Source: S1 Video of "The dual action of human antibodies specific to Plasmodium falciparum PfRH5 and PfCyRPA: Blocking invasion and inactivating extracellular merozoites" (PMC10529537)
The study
The authors film live cultures of the human malaria parasite Plasmodium falciparum (clonal 3D7 line, blood stage) with human red blood cells, and test what monoclonal antibodies against two parasite proteins, PfRH5 and PfCyRPA, do to the parasites and to their interaction with red cells.

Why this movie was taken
It is the control. The culture contains EBL 040, an antibody against Ebola virus that is not directed at the parasite, at 400 µg/mL. A schizont (the mature parasite stage, which contains many daughter parasites called merozoites) is filmed among red blood cells. Single greyscale panel, apparently transmitted light; no fluorescent marker is mentioned. The printed clock runs from about -3 s to 9 min 59 s; what time zero marks is not stated. Playback is 10x live speed. No scale bar is given. A white arrow added by the authors appears twice to point out one merozoite.

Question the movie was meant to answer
How do the schizont, its merozoites and the surrounding red cells behave over about 10 min with the control antibody, and when does any change occur?

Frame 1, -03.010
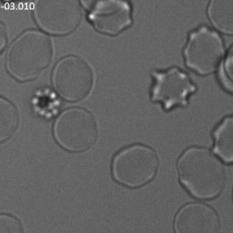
A mature *P. falciparum* schizont sits among human red cells and looks close to egress: about ten merozoites form a rosette around a compact dark core, the haemozoin left from haemoglobin digestion. With the daughters so distinct and no host-cell outline clear around them, the vacuole and host membranes are probably already weakened, but the cluster is still together, so release has not happened. Two smooth red cells touch or nearly touch it and would be the nearest targets.

In other work, proteases break down these membranes and merozoites scatter within seconds. Each then attaches, deforms a red cell, reorients its apex and, through PfRH5 complexed with PfCyRPA and Ripr binding basigin, commits to a tight junction and enters, usually within a minute or so. The red cell often then crenates (echinocytosis) and later recovers. Because EBL 040 does not target the parasite, this culture should show that sequence unblocked, the baseline for anti-PfRH5 and anti-PfCyRPA antibodies.

Several red cells away from the schizont are already spiky, one strongly so, while others are smooth discs. This crenation precedes any release from this schizont, so it probably reflects culture conditions, contact with glass or cell ageing; only new spikes on a smooth, merozoite-contacted cell would suggest a response to invasion.

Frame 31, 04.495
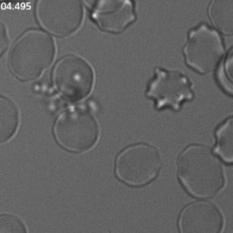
The schizont has ruptured and its merozoites are now free and meeting red cells. The rosette jostled but held until about half a second before zero, then had broken open by +0.7 s, so the clock's zero probably marks egress. Release this abrupt suggests that stored tension was let go at once: in other work, proteolysis weakens the membrane and its cytoskeleton until the red cell membrane opens, curls back and flings the daughters out.

Over the next four seconds the merozoites spread only about one red-cell diameter, many of them ending up against the two adjacent red cells. One lies over the upper cell, though whether above or below it cannot be told. The dark haemozoin has been carried to that cell's edge and looks blurred, probably out of focus in the spent residual body; it is not inside the cell.

Both contacted cells remain round and smooth, so these contacts look like early, probably reversible attachment. No clear deformation or entry is visible yet.

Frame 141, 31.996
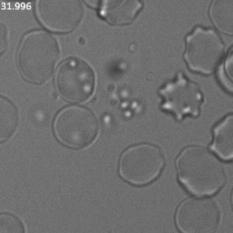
The merozoites are now dispersing and sampling cells, after an egress burst that is over. By about 9 s many had left the rupture site, and since then they have mostly wandered and shifted in focus, as expected of micron-sized bodies carried by Brownian motion and weak flow. At least fifteen are now visible, so the schizont held more than the ten first in view, with others hidden in depth.

Several merozoites remain over the upper red cell, changing position from moment to moment, which fits reversible surface contact better than a fixed junction. One contact looks stronger: at about 26 to 27 s a merozoite over the upper part of that cell appears bent and the nearby membrane is drawn in, but the cell is smooth again within a few seconds. This is probably active deformation that failed to commit. In other work, weak and strong deformation report successive ligand steps before PfRH5 acts, and contacts that do not end in invasion mostly deform the cell weakly or not at all (PMC4344246). No entry or new crenation is evident.

The haemozoin stayed at or over the cell's edge until about 25 s, then drifted off, confirming it was outside. The loosely grouped free merozoites remain separate, with no convincing sign of clumping.

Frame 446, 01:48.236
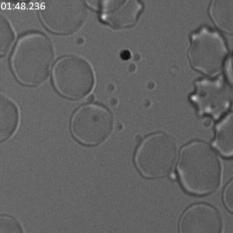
One merozoite invades the lower red cell in this interval. At 43 s several sit at the near margin of the upper cell; at 44.5 s one is in the gap, and at 45.7 s one, probably the same, touches the lower cell's rim. By 48 s it lies over that cell's face. At 49.5 s, where the authors' arrow appears, the membrane buckles around a bent-looking body, then smooths within a few seconds. In other work such strong deformation depends on EBA and PfRh ligands and the parasite's motor, with PfRH5 binding basigin next (PMC4344246).

The body then holds its place, dims from about 55 s to a pale ring at 60 s, and is a dark dot by 63 s. Merozoites close by stay bright, so this is probably passage into the cell and not a shared focus change. Contact to the start of dimming takes about 10 s and the dimming about 8 s, close to published averages of 9–13 s before entry and 10–11 s for entry (PMC4344246). The junction itself is not resolved. The dot is faint from 1:08, then distinct again by 1:36. Its host is smooth, with no echinocytosis yet.

Other merozoites touch this host and leave without entering, so contact alone is not enough. Several free ones are fixed on the glass by about 1:05, two lie beside the haemozoin, and one is lodged between the two original targets. The already spiky cell has drifted against its neighbours.

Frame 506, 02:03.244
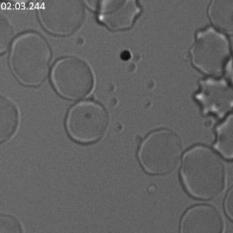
The lower red cell now carries its new parasite as an internal passenger. As the cell drifts, the dark body travels with it while settled merozoites just outside stay put, as expected after the entry near one minute. It stays compact but swings about 25 degrees round the cell's centre, toward the upper neighbour, which suggests the host is slowly turning. The cell's edge looks slightly angular at 1:50 and 1:58 and rounder at 2:03, so host deformation is still mild. In other work echinocytosis begins on average 31–38 s after entry is complete and follows about three quarters of 3D7 invasions (PMC4344246); about a minute after this entry there are no spikes.

Other contacts remain weak. A merozoite wedged between two cells farther off comes loose and floats away, while another drifts up to an already crenated cell's rim, where it becomes faint. The merozoite lodged between the original targets stays there as the cells press closer, probably trapped rather than committed.

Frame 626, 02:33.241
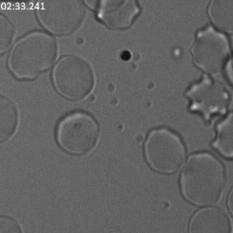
The infected red cell begins to change shape while it carries its parasite away. The cell separates from its upper neighbour and drifts about a third of its diameter, and the dark body goes with it, shifting only slightly round the cell. From about 2:15 the margin nearest the parasite becomes heavier and is cut into blunt facets, a change its upper neighbour does not share, so general focus does not explain it. Just over a minute after entry this could be a weak start of the host's echinocytic response, although there are no spikes and local lifting of the cell remains possible.

The merozoite that had been lodged between the two cells stays behind, so it was trapped or resting on the glass, as suspected. Another red cell similarly pulls away from a merozoite beside its rim, showing that proximity alone does not mean commitment.

A floating merozoite approaches an already crenated cell at 2:18 and one does so again at 2:28, but neither approach lasts. Another free merozoite has sunk and stopped moving by 2:13.

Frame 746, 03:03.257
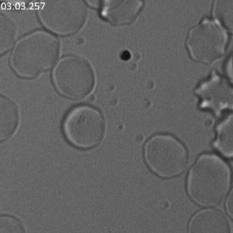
The infected red cell's margin thickens further on the parasite's side, and the parasite itself starts to lose its merozoite shape. From about 2:43 the compact dot becomes a larger oval, with a paler middle near 2:58 to 3:01, while settled free merozoites remain compact. This is about two minutes after entry. In other work the new parasite spins and puts out pseudopodia before becoming an amoeboid ring (PMC11189555), so early remodelling is plausible, though turning of the cell could also change its profile.

The host drifts back toward its former upper neighbour and the parasite travels with it, while the merozoite just beyond its rim stays on the glass. The heavy, cornered upper edge persists without spikes, which could be a mild shape response to invasion or one-sided lifting of the cell.

A floating merozoite shows the opposite outcome. It drifts over the milder crenated cell from 2:38, crosses it in about 15 s and appears beyond its far rim at 2:58, without visibly holding on. It was probably suspended above the cell. The strongly spiky cell also shifts away from a merozoite that stays put, so that contact had not committed either.

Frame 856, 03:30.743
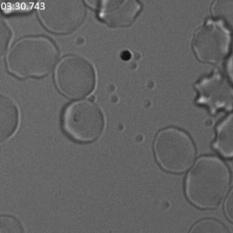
The infected red cell turns as a unit with its parasite. From about 3:10 to 3:30 the dark body swings roughly 70 degrees round the cell's centre at a steady distance from it, and the heavy edge swings with it. The thickening is therefore fixed to the part of the cell that holds the parasite, and rotation is probably driven by flow or contact with neighbours; some movement of the parasite itself cannot be excluded. The margin is still faceted without spikes, so if this is a response to invasion it is weaker than typical echinocytosis.

The cell also settles back against its upper neighbour, trapping the resting merozoite at their junction again. Elsewhere, a smooth cell drifts away from a merozoite near its rim, which remains on the glass, and the free merozoites beside the haemozoin hardly move. A larger neighbour with no visible parasite keeps a notched lower margin as it changes shape, a reminder that deformation alone does not report invasion.

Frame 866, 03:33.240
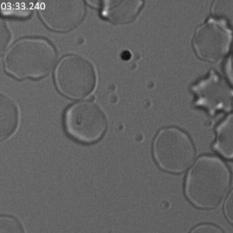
The infected red cell shows no new step in these 2.5 s. It drifts slightly and its parasite goes with it, while the merozoite at the junction with its upper neighbour stays put. The parasite looks narrower and more drawn out by 3:33, which would fit the flexible shape of a newly internalised parasite, but free merozoites pale and darken together as focus shifts, so so brief a change cannot be read as development. The host keeps its thick edge and becomes a little more angular, still without spikes.

The strongly crenated cell rocks and shifts while keeping its spicules, which suggests a stable, already established membrane shape moved by flow or neighbours rather than fresh crenation. The notched larger cell also keeps its notch as it drifts. Free merozoites stay in place, probably settled on the glass and out of reach of new targets unless a cell drifts onto them.

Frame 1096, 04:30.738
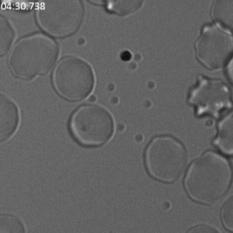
The infected red cell holds its altered shape through this minute. Its margin stays thick and faceted on the parasite's side, about as strongly as at any time so far, while its upper neighbour's rim is unchanged. It again separates from that neighbour and its parasite goes with it, still beside the heavy edge, while the merozoite at their former junction stays on the glass. Parasite and edge turn together a little farther toward the cell's lower side.

Three and a half minutes after entry the host still has no spikes. In other work echinocytosis follows about 77% of 3D7 invasions and lasts 5–10 min (PMC4344246), so this cell is either one that does not crenate fully or is showing a weak form of the response; lifting of one side could give a similar edge.

The drift brings this cell's rim up to a settled merozoite by about 4:11, without visible deformation. Smooth cells with no visible parasite turn mildly polygonal too, so slight angularity alone is not an invasion signal. Free merozoites barely move and are probably losing infectivity.

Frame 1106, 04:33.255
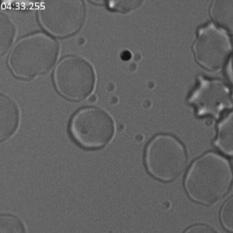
The infected red cell shows no new step in these 2.5 s. It slips slightly farther from its upper neighbour, and its parasite moves with it, still off-centre beside the heavy, faceted edge, while the merozoite at the old junction stays on the glass. The host has no spikes, so its response to invasion remains at most mild.

The two already crenated cells shift and rock. In the strongly spiky one, two small dark spots become clearer near the bases of its lower spicules. They are probably spicules or membrane folds turned toward the viewer as the cell tilts, since no free merozoite is seen arriving; a parasite hidden on the cell cannot be excluded. The larger neighbour's notch becomes shallower, suggesting a reversible bend or a change of tilt rather than a fixed membrane defect. Free merozoites remain settled, with no new contact visible.

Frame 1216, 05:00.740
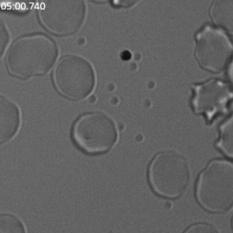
The infected red cell stays angular, with a flattened lower margin between blunt corners, but does not progress to spikes. Such facets were already present at 4:30, so this looks like a held mild shape change and not the start of a new one. The cell drifts away from its upper neighbour and the parasite moves with it, close to the heavy edge. The parasite looks fainter and more drawn out by 5:00, which could be tilt or focus and does not by itself show ring formation. Smooth cells without a visible parasite are also polygonal, though none has so thick an edge.

The strongly crenated cell turns, shortening its side spicules in view and bringing one down over the settled merozoite just below it, which can no longer be picked out. The cell came to the parasite, so this need not be attachment. A smooth cell likewise drifts until its rim meets another settled merozoite, without visible deformation. The other free merozoites barely move, so new encounters now depend mainly on red cell drift.

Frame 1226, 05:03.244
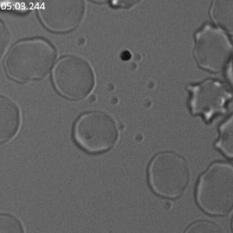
The infected red cell changes little in these 2.5 s: its flattened lower margin softens slightly, but the heavy edge and blunt corners remain and no spikes form. So small a change fits flexing of the membrane and not recovery from, or onset of, echinocytosis. The parasite looks compact again in nearly the same off-centre place, so its drawn-out look at 5:00 was probably focus or tilt. The merozoite just outside this cell's rim produces no visible deformation.

The strongly crenated cell shifts sideways and rocks, bringing an upper corner spicule into clearer profile while the lower one persists. A dark spot at that lower spicule's base becomes more distinct; it could be a membrane fold or the merozoite hidden earlier, and these views cannot decide. The other free merozoites stay settled.

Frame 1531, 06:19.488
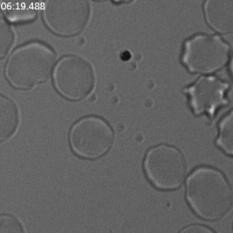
The infected red cell recovers its even disc shape. Until about 5:35 its lower margin is thick and flattened between corners; from about 5:45 to 5:52 these soften, and by about 6:07 its rim is as light as before the change began. The change has therefore lasted roughly three and a half minutes, was much stronger than in smooth neighbours, and reversed. That fits a mild, spikeless response to invasion followed by recovery, though settling of a lifted side is possible. In other work full echinocytosis lasts 5–10 min before the cell recovers (PMC4344246).

The parasite looks larger and irregular from 5:19 to 5:45, with dark lobes around a paler gap, then small or streaked as the cell flattens. About four and a half minutes after entry this fits remodelling toward a ring; tilt clearly also affects its outline.

As the strongly crenated cell moves up, a faint body shows just below its lower spicule, around 5:54 and again at 6:19. This is probably the settled merozoite it had covered, left behind uncommitted. The milder crenated cell's scallops swing from its top toward its side, suggesting rotation of existing crenation.

The larger neighbour's notch nearly disappears, then returns deeper on its lower margin, so it could be a lasting fold seen only at some tilts.

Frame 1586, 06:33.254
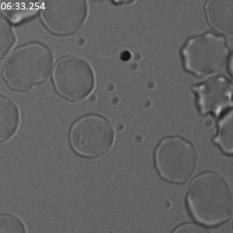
The strongly crenated red cell drifts clear of the merozoite it had covered, leaving it isolated on the glass below the spicules. This confirms the parasite was only overlapped, and it makes a merozoite hidden on that cell unlikely as the source of the earlier dark spot at its lower spicule. Six and a half minutes after egress, this merozoite shows no hold on the cell, whether from lost infectivity or from never having touched it effectively.

The infected red cell stays round, without spikes. Its parasite, a faint streak at 6:19, is clearer by 6:22 and by 6:33 looks like a small, drawn-out or double dark body at much the same off-centre site. The free merozoites also sharpen by 6:33, so the fading was probably focus or tilt. The double outline differs from the single compact dot of the first minutes, which fits continuing change of shape inside the cell.

The larger neighbour keeps its notch throughout, favouring a lasting fold. A smooth cell drifts without visible deformation, and other merozoites barely move.

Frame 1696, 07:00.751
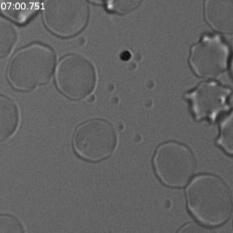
The authors' arrow returns between about 6:47 and 6:55 and points to the parasite inside the lower red cell, the same one whose entry they marked from 49 s to 67 s. The parasite moves with its host as the cell drifts and lies a little nearer the rim. Through the arrowed frames it is small and often double, and by 7:00 it is spread into faint specks, while free merozoites, though some pale with focus, still look like single compact bodies. That contrast makes ring remodelling plausible about six minutes after entry, though tilt could mimic it. The host is smooth, its earlier angular edge gone.

The host's rim reaches a settled merozoite at about 6:42, then drifts off without visible deformation, so that contact did not commit. The strongly crenated cell slides back over the merozoite it had uncovered. The milder crenated cell's scallops become more prominent at its top and flatter along one side, probably because it is tilting or rotating.

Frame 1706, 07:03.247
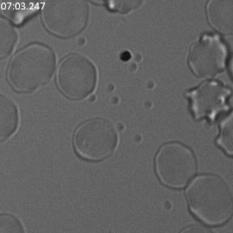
The parasite in the lower red cell shows no clear step of development, but its appearance changes quickly: the specks seen at 7:00 reduce to a faint light-and-dark streak within 2.5 s, at the same off-centre site. Free merozoites stay plainly visible, so a general focus shift is not enough to explain this; slight tilt of the host, a change in the parasite's depth, or movement of the parasite itself is more likely. In other work a newly internalised parasite spins and extends pseudopodia as it becomes a ring (PMC11189555), which could also give so changeable an outline, but that is a guess here. The host remains round and unspiked, and its rim moves up to a settled merozoite again without visible deformation.

The milder crenated cell loses the scalloped profile of its free side while the bumps at its top persist, which fits rolling of existing crenation better than recovery. The larger neighbour's notch becomes shallower again, as expected for a fold seen at changing tilt. Other merozoites stay settled.

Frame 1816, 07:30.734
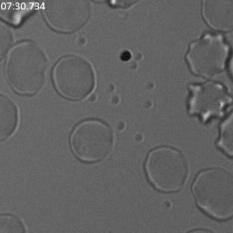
The internalised parasite stays with its host red cell as that cell pulls away from the settled merozoite at its rim, so again one parasite is carried and the neighbour is not. It looks pale and specked, at times crescent-like, around 7:08 to 7:12, then pale and small by 7:30, always on the same lower side of the cell. It has not returned to the compact dark dot of the first minutes, but since its outline keeps fluctuating no closed ring can be claimed yet. The host is still smooth, with no spikes about seven and a half minutes after egress.

The milder crenated cell regains scallops on its free side from about 7:08, which supports tilt or rolling rather than recovery. The strongly crenated cell turns slightly, moving its spicules together. The larger neighbour's notch shifts from its lower margin up its side, as expected if a lasting fold turns with the cell.

Two smooth cells that were touching separate by 7:25, so their adhesion was weak. The other free merozoites remain settled.

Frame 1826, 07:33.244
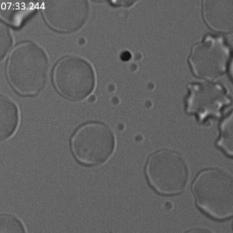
The parasite in the lower red cell stays with its host through another small drift, taking no new step of invasion or development. The host slips away from its upper neighbour and the body follows, still low and off-centre, while the settled merozoite near the host's rim stays put. The body turns from a pale spot to one or two dark specks, but free merozoites on the glass darken over the same 2.5 s, so this is largely focus and not ring remodelling. The host is still round and unspiked.

The strongly crenated cell shifts away from the side of its lower spicule, and a faint body begins to show there. This is probably the settled merozoite it had slid over, being uncovered again, which would fit overlap without any hold on the cell.

The milder crenated cell's free side smooths while its top bumps persist, and the larger neighbour's notch becomes fainter. Both changes are quick and have reversed before, so tilt of existing membrane shapes explains them better than recovery.

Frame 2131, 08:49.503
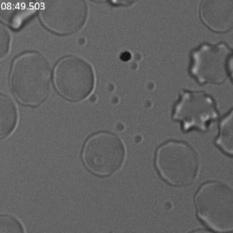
The parasite in the lower red cell takes on the form of a young ring. From about 7:38 to 7:57 it is a pale, rounded outline about a quarter of its host's diameter, closed for much of that time and with a dark centre near 7:52 to 7:56, whereas free merozoites remain small single bodies. This comes about six and a half minutes after entry. In other work the merozoite becomes an irregular, amoeboid ring within minutes, with its membrane and vacuole enlarging to fit (PMC12116788; PMC11189555), so early ring formation is the best reading. The outline then fades or breaks into specks, as near 8:24, and shows a loop again at 8:49, so tilt, depth and changes of parasite shape probably all contribute. The host carries it toward and away from the settled merozoites, staying smooth.

The strongly crenated cell separates from the milder one by about 7:58, so their contact was weak. A dark spot between its lower spicules now lies near the merozoite it had uncovered, probably through overlap again. The milder cell keeps scallops along its free side from then on, longer than before; a settled rolled position explains this, but modestly increased crenation is possible.

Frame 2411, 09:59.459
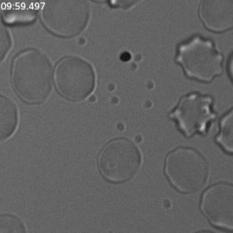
The parasite in the lower red cell keeps returning to a ring-like or looped outline, which fits an early ring nine minutes after entry. Its small pale outline is clear at 9:00, fades around 9:13, is seen again near 9:22 and from 9:35, and remains faintly visible at the end, always low and off-centre as the host drifts. The fading points to tilt or depth, or to a parasite that is still changing shape. The host touches both settled merozoites near its rim without deforming and ends smooth and disc-like.

About a dozen merozoites remain outside cells, settled and still compact. Under the control antibody, one invasion is seen from this schizont. In another recording of this study with an anti-PfRH5 antibody, extracellular merozoites spread into irregular pseudo-rings; nothing like that is evident here.

The strongly crenated cell turns after 9:24, carrying its spicules round as a fixed pattern and briefly uncovering the merozoite beneath. The milder one separates from its neighbour and shows scallops around nearly its whole rim by 9:59. Rolling could expose them, but slight further crenation is possible; no parasite is seen on it.

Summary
A mature *P. falciparum* schizont releases merozoites that must bind and enter a new red cell before their infectivity fades. The rosette around the haemozoin ruptured at about clock zero, between roughly -0.5 and +0.7 s, and many merozoites left the site by 9 s. Several touched the upper red cell, one probably deforming it near 26 s, without entering.

One merozoite crossed to the lower cell and touched its rim at about 46 s. The membrane buckled at 49.5 s and smoothed within a few seconds; the parasite held its place, dimmed from about 55 s and was a dark dot inside the cell's outline by 63 s. Two invasions in another recording of this study with the same antibody show the same sequence, and the timing matches published 3D7 averages (PMC4344246). The tight junction was not resolved, but entry is well supported. The parasite then travelled and turned with its host. Its outline enlarged from about 2:43, was a pale ring at 7:38–7:57, and was still ring-like near the end.

The host formed no spikes, but its margin on the parasite's side was thick and faceted from about 2:15 to 5:45, then recovered. Most free merozoites settled within about 65 to 85 s and stayed compact.

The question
The movie answers this largely. Egress falls between -3.010 and 4.495. Dispersal and reversible contacts follow (31.996), then one invasion, about 46 to 63 s, before 1:48.236. Its host changes shape from 2:33 to 5:03 and is an even disc by 6:19, without spikes; the parasite looks ring-like at 8:49 and 9:59. About a dozen merozoites remain outside cells at the end, without convincing clumping or pseudo-rings. The spiky cells were crenated before egress. As a control, the movie shows that egress, strong deformation, entry and early ring formation proceed at ordinary speed with EBL 040, but one schizont cannot establish rates or antibody effects.

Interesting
1. The host thickened and faceted on the parasite's side for about three and a half minutes, without spikes, starting a little over a minute after entry. This could be weak echinocytosis or one-sided lifting of the cell. In other work echinocytosis follows about 77% of 3D7 invasions, 31–38 s after entry on average (PMC4344246). The change and recovery are fairly certain, the cause is not. Membrane-labelled red cells and a calcium indicator, imaged rapidly in three dimensions, would test it.

2. Only one of at least fifteen merozoites was seen to invade, although several touched the upper cell first. In other untreated cultures about 1.7 invasions per rupture were seen (PMC4344246, strain D10), so this yield is not unusual. Contact may usually fail before apical commitment, or red cell receptivity may vary. Many egresses could be scored for contact, deformation and entry, with basigin measured on contacted cells.

3. Settled merozoites barely moved or changed shape, even when red cell rims reached them minutes later. They may have lost infectivity, stuck to the glass or presented the wrong surface. The immobility is clear, the cause unknown. Fresh and aged merozoites could be placed on red cells with optical tweezers, and different glass coatings compared for gliding.

